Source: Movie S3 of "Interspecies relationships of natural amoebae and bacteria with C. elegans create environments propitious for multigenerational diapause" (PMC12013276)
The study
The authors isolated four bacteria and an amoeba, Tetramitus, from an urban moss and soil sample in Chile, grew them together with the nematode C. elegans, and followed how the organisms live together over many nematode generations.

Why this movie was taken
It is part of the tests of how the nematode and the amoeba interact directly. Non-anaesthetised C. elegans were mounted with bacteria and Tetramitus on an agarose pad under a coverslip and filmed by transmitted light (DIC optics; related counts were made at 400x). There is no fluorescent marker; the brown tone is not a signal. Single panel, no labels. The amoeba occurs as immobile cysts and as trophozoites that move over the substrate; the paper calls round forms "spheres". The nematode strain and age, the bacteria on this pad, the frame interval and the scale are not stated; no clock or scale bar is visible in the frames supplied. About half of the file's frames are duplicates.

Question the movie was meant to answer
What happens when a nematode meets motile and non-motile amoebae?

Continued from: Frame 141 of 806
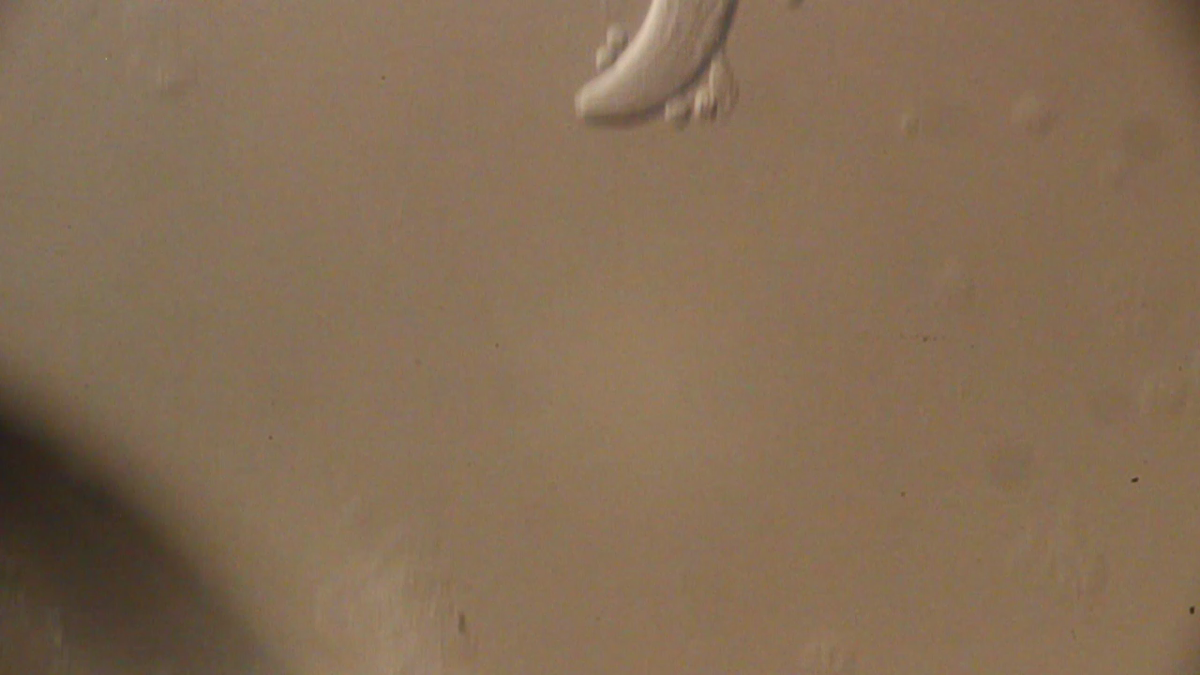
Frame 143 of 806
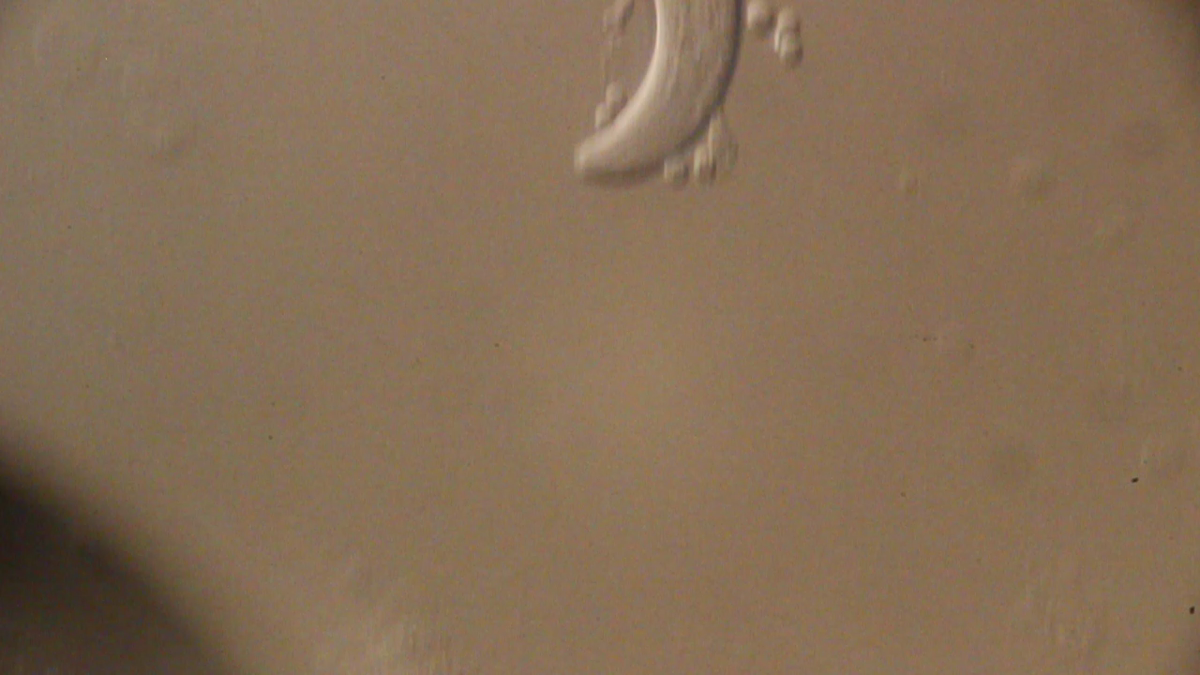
Neither the worm nor the amoebae visibly changed. The worm's head tip, the outer-curve spheres, the inner pair and the distant flattened cells all shift together by nearly the same amount, so the pad was moved and the worm did not crawl. The worm keeps its neck bent toward the inner curve in line with its body, which suggests that the inward swing has paused, at least over this short interval.

The shift brings more of the worm's body into view, with further amoebae beside it. A small group of spheres lies off the outer curve, its nearest cell almost at the cuticle and the others clearly separate. More rounded cells lie farther back along the inner curve, where a faint line runs toward the inner pair. This could be the edge of a liquid film or a thin cell extension. Fluid or the worm's earlier bending may therefore have gathered cells along both flanks without adhesion, but this is a guess. The mouth remains clear.

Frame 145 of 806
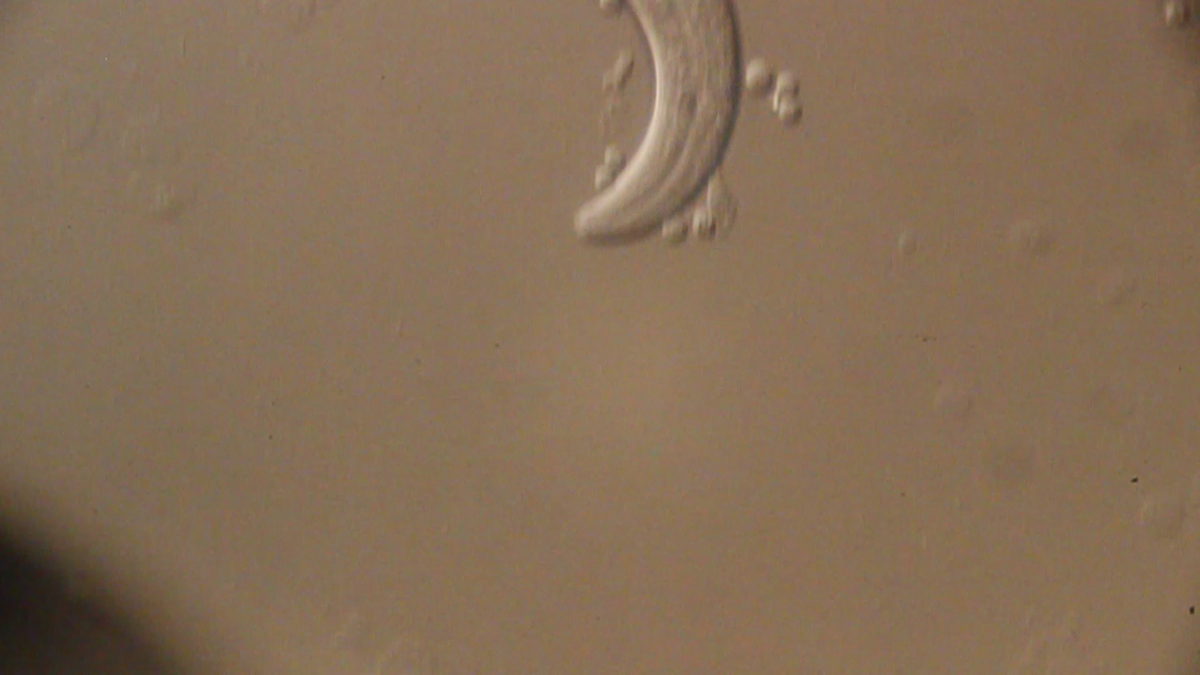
Neither the worm nor the amoebae visibly changed. The head tip, the spheres on both flanks and the distant flattened cells all shift together by nearly the same amount as the pad moves again, so the worm neither crawled nor clearly swung its head. Sharper focus shows the long lines in its front end, probably pharynx and lumen, curving smoothly toward the inner curve, as expected if neck muscle on that side remains shortened.

Farther back on the inner curve, one of the cells I called rounded now looks irregular and lobed, so it may be a trophozoite. A faint, granular strand runs from it toward the inner pair, separated from the cuticle. That keeps a thin cell extension or bacterial debris plausible alongside a fluid edge. The off-flank spheres keep their spacing, with the nearest almost at the cuticle. More flattened cells are distinguishable far from the worm, so amoebae are not confined to its flanks. None is at the mouth.

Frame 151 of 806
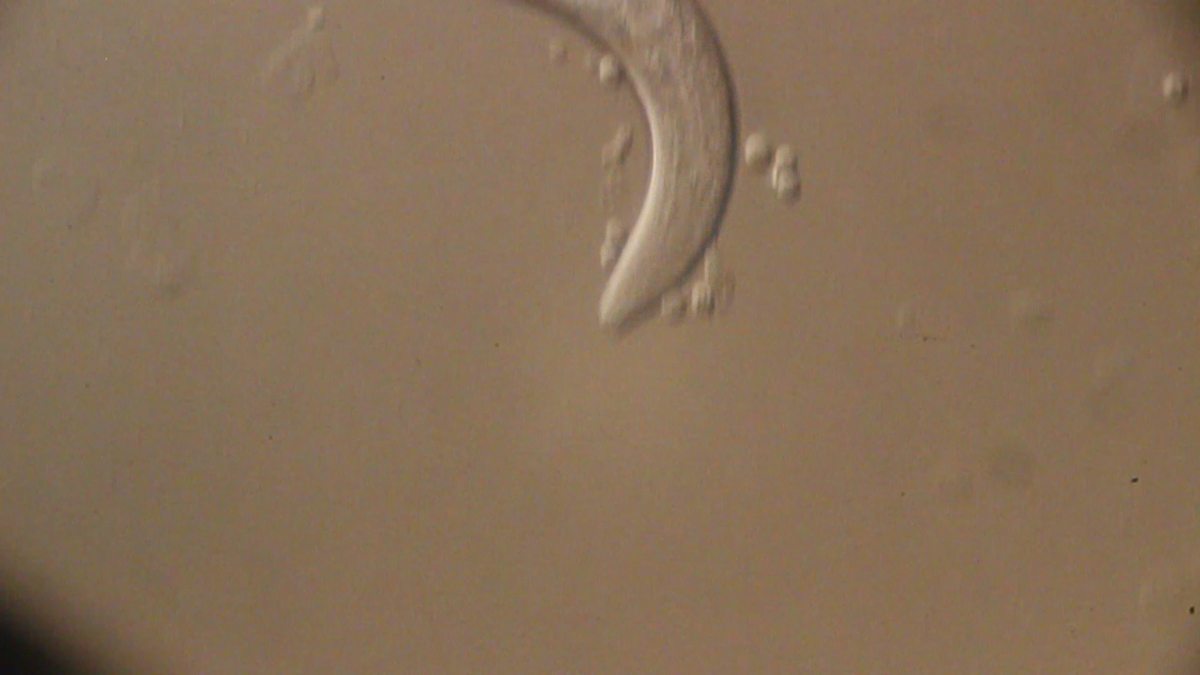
The worm resumes backing up and swings its head back toward the outer curve, ending the pause after its inward bend. Measured against the flanking spheres, the body slips tailward by nearly half a sphere diameter, fastest at the end, while the tip moves outward and the front of the head straightens. Shortening outer-curve neck muscle as the inner-curve side relaxes would bend the head this way, while a reversed body wave would carry the worm back. The two movements together bring the mouth closer to the outer-curve pair, but no sphere lies at it, so this remains most like exploration.

The spheres on both flanks hold their spacing as the pad moves, and the elongated presumed trophozoite stays put. Briefly sharper focus resolves the inner pair as separate, round cells and breaks the strand beside the inner curve into small granular patches, which favours bacteria or debris over a continuous fluid edge. A large, flattened cell with a lobed margin and internal round body, probably a spread trophozoite, also appears away from the worm; crawling is not established.

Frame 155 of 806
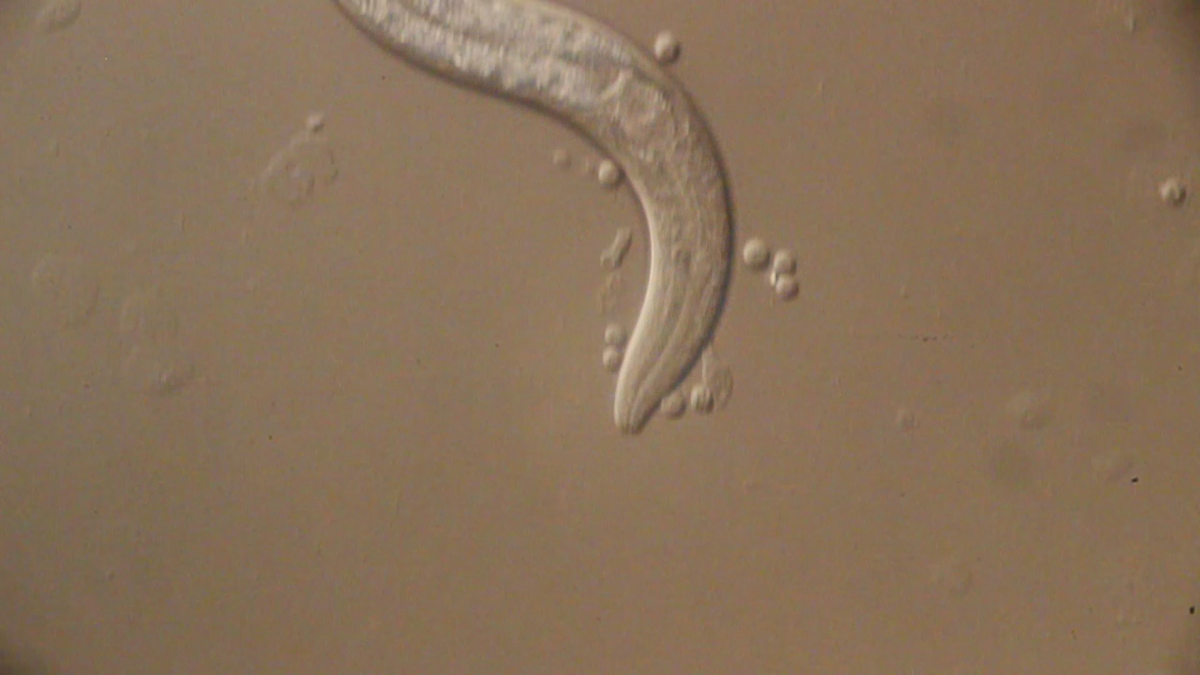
The worm keeps backing up as it continues its head swing toward the outer curve. Measured against the spheres, the body slips tailward by about a quarter of a sphere diameter while the tip swings sideways, as expected if outer-curve neck muscle keeps shortening during a reversal. The mouth comes closer to the nearest sphere, which now lies almost against the side of the head but not at the opening. The worm shows no recoil or change of pace, so any contact there is not visibly repelling it.

Sharper focus strengthens the feeding anatomy: the pharyngeal lumen curves to the mouth, and the terminal bulb sits just ahead of the granular intestine.

The spheres hold their places. Beside them, the presumed trophozoite has become broader and flatter, with a narrow process toward the cuticle, which fits a trailing tail or an attachment. The lobed inner-curve cell and the spread cell farther away do not crawl detectably.

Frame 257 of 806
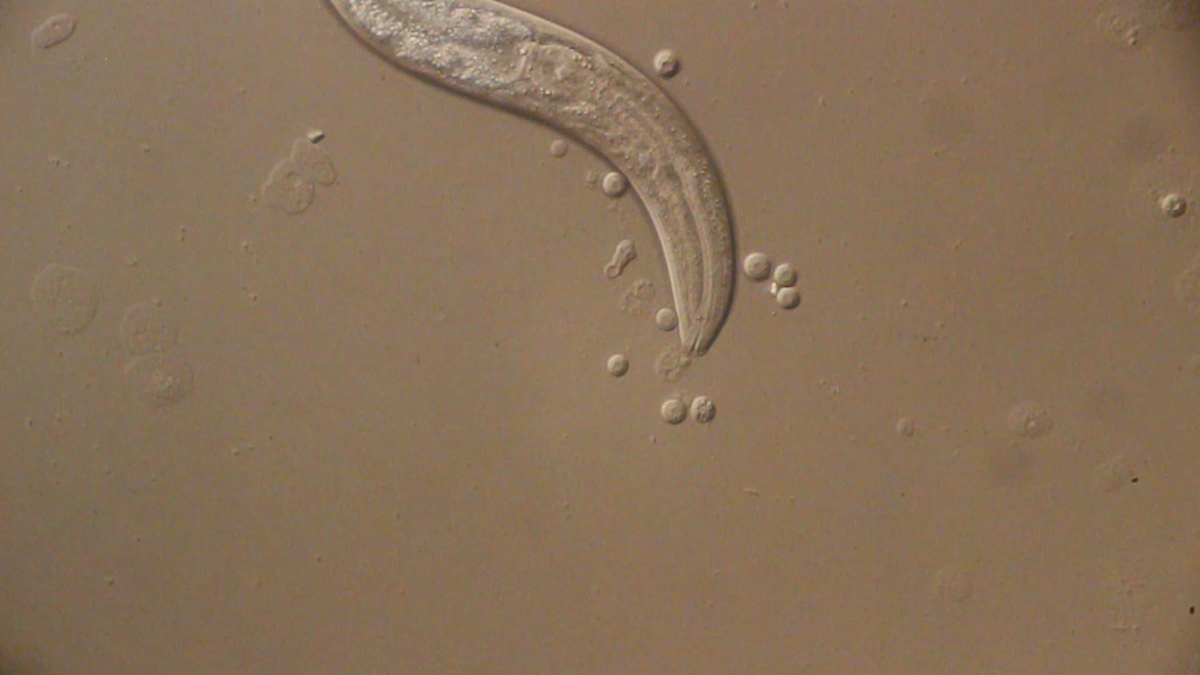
The worm backs up at a steady pace and stops soon after its lips meet the trophozoite, their first clear meeting with amoebae. The terminal bulb retreats about four sphere diameters, then stands still for the rest of the interval. As the head curls inward, the tip first meets one of the inner spheres, which is neither swallowed nor carried off when the worm swings outward again. Its former partner moves with the flank, so local adhesion or trapping by fluid now looks likelier.

The trophozoite, lobed beside two spheres, jumps to the lips within a few frames as the head swings across it, and rounds up. The neighbouring spheres stay sharp and still, and the pharyngeal lumen is open just afterward, so a tug by the head or suction from a pump could each have moved it. The lumen then opens about every ten frames. Granules bulge from the cell toward the mouth, and its contrast falls by about half while the granular sphere beside it keeps its own. The cell is therefore probably damaged and leaking, although most of it is still visible outside the mouth and ingestion is not. The retreat began before this contact, so it need not be avoidance; stopping there could be a feeding response.

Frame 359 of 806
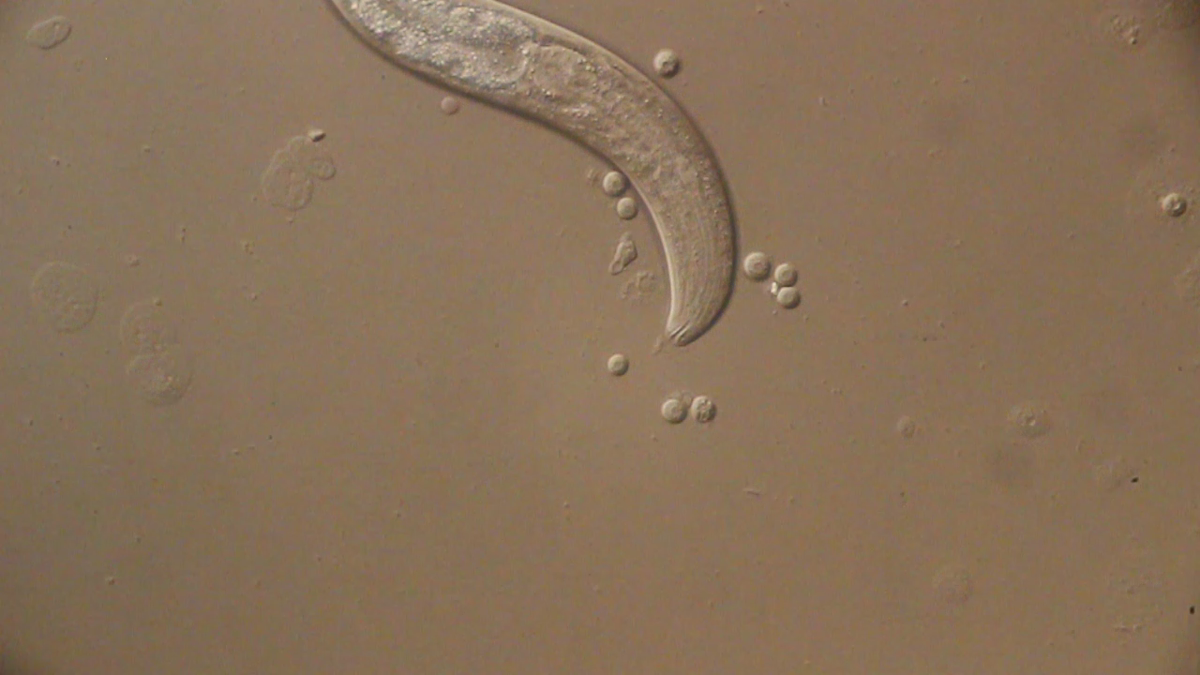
The worm probably eats the trophozoite at its lips, making this the movie's first likely case of predation. The body holds still while the pharyngeal lumen opens about every ten frames. The pale cell stays outside the mouth and fades further around a clear vacuole. Then, as the lips press against it, nearly all of it disappears within about four frames as the lumen opens again. A small ring, probably the vacuole, is left and soon breaks into debris. When the head swings aside, that spot holds only debris, so the cell was not hidden beneath the head. Pumping suction could draw in a soft, already damaged cell, whole or in pieces, although some contents may have dispersed outside and passage down the pharynx is not visible.

The spheres remain uneaten. Two along the inner curve travel tailward by similar distances, about five cell diameters, one stopping beside a stationary neighbour, while the terminal bulb stays in place. Body movement alone therefore does not carry them; fluid flow along the cuticle, or possibly active gliding, could. A nearby irregular cell draws in its knobbed end while staying in focus, consistent with a live trophozoite.

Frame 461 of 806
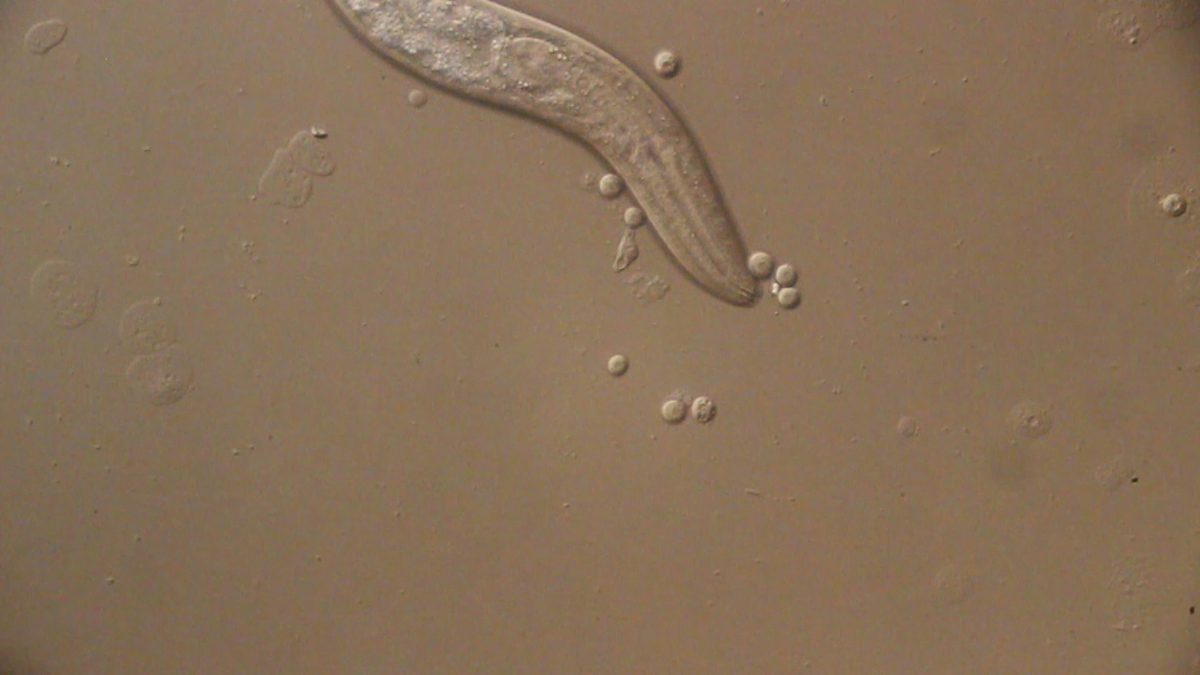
The worm resumes exploratory head swings, creeps back by about one sphere diameter, and now brings its lips to an uneaten sphere. It swings outward, curls back, then sweeps much farther to the outer-curve cluster, as alternating neck-muscle contraction would produce. The slight reversal comes mostly with this last sweep. The lips meet the nearest sphere, which is pushed aside slightly at most and stays whole. A rounded, possibly walled cell should resist suction better than a soft trophozoite, but this contact is too brief to show rejection. The scrap left at the lips earlier disappears early on, consistent with finishing the meal, though it could have been carried off.

During the last sweep, one of the inner-curve spheres follows the receding neck and separates from its partner, while the irregular trophozoite elongates toward it. Attachment or fluid drawn into the vacated space could do both. The sphere farther back drifts tailward, then partly returns, which favours passive transport over gliding. Away from the worm, a spread trophozoite enlarges one rounded lobe while staying in focus, a likely pseudopod advance, unless two cells overlap.

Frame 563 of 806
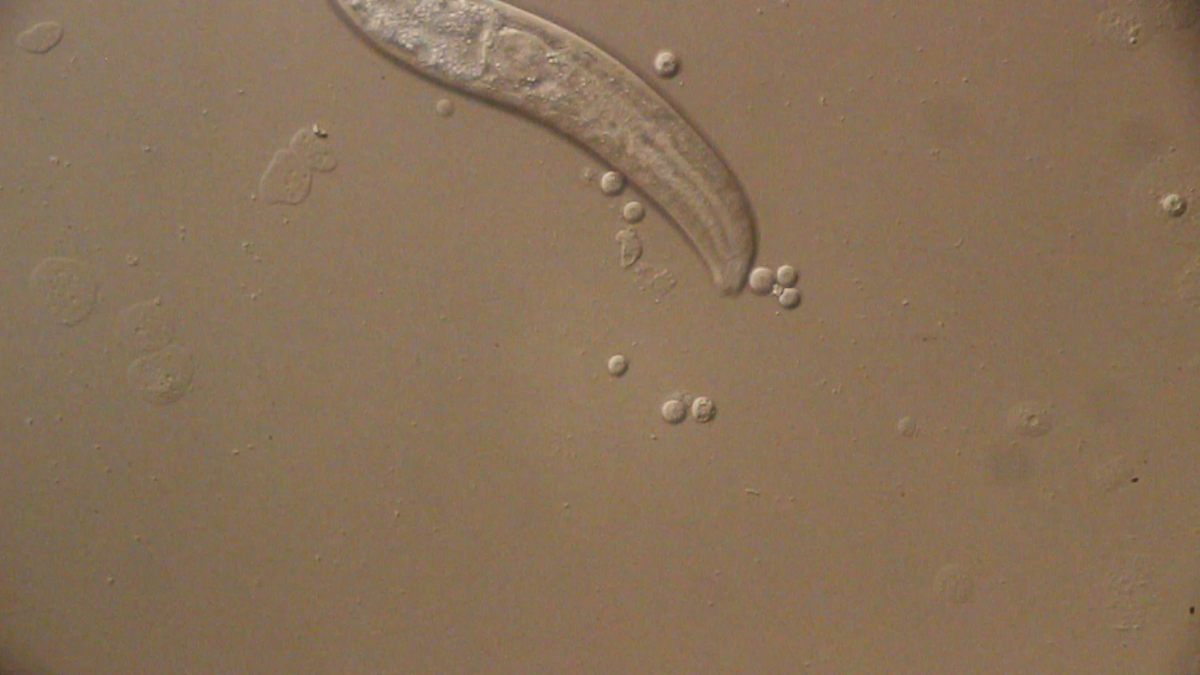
The worm gives a sphere a longer test at its lips and leaves it uneaten. The lips stay at or beside the nearest outer-curve sphere for about half the interval, and the pharyngeal lumen opens several times meanwhile, so the worm goes on pumping against it. The sphere shifts but neither deforms nor enters the mouth, and the head then curls past it. The trophozoite at the lips earlier disappeared between pumps, so rounded cells look less vulnerable. A stiff wall, size or poor alignment with the mouth could each explain this; deliberate rejection is not shown.

The head then swings rapidly back toward the inner curve, pushing the sphere about one diameter in the same direction while its two neighbours barely move, so the cluster is not rigidly bound.

On the inner curve, the sphere near the trophozoite first moves toward its partner, shifts headward as the neck bulges, then returns as it hollows. This reversal favours pushing and fluid drag, possibly with weak adhesion, over crawling. The sphere farther back also drifts headward. The irregular trophozoite becomes blunter without clearly travelling, so its earlier elongation did not lead to crawling.

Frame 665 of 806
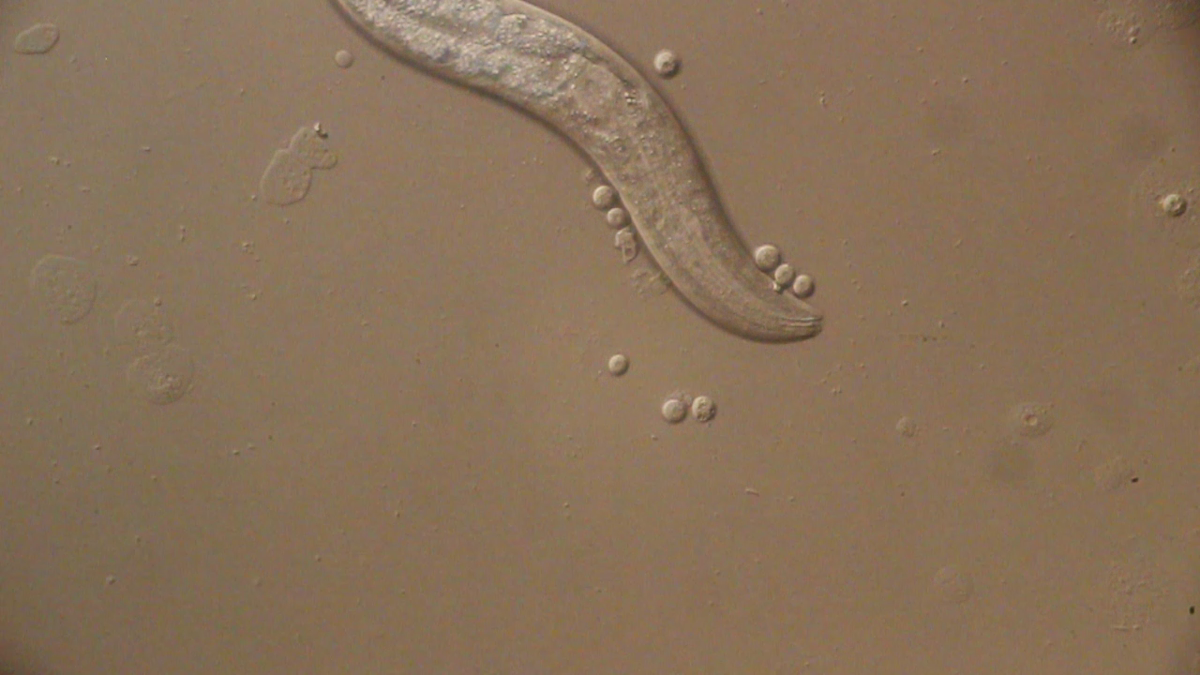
The worm crawls forward and bends its head around the outer-curve cluster, leaving all three spheres uneaten. The terminal bulb advances about three sphere diameters with the head, fastest early and slower afterwards, so this is locomotion as well as a neck swing. A tailward-travelling body wave would produce it, while outer-curve neck muscle shortens.

The concave side of the head presses the spheres from a triangle into a row, with the scrap among them moving too. The lips touch the last sphere and push it aside without visible suction deforming it, though the pharyngeal lumen keeps opening, then move beyond it. Soft trophozoites still look more vulnerable, though alignment was again imperfect.

On the inner curve, the bulging neck presses the nearest pair aside, and the irregular trophozoite becomes more compact without travelling. The sphere farther back slides tailward, fast while the worm advances quickly and slower as it slows. It moves opposite to the cuticle, so adhesion cannot be dragging it; the body wave probably pushes it, or fluid trapped in the bend carries it. Away from the worm, an oval trophozoite creeps forward by about a sixth of its length, so motile amoebae are present.

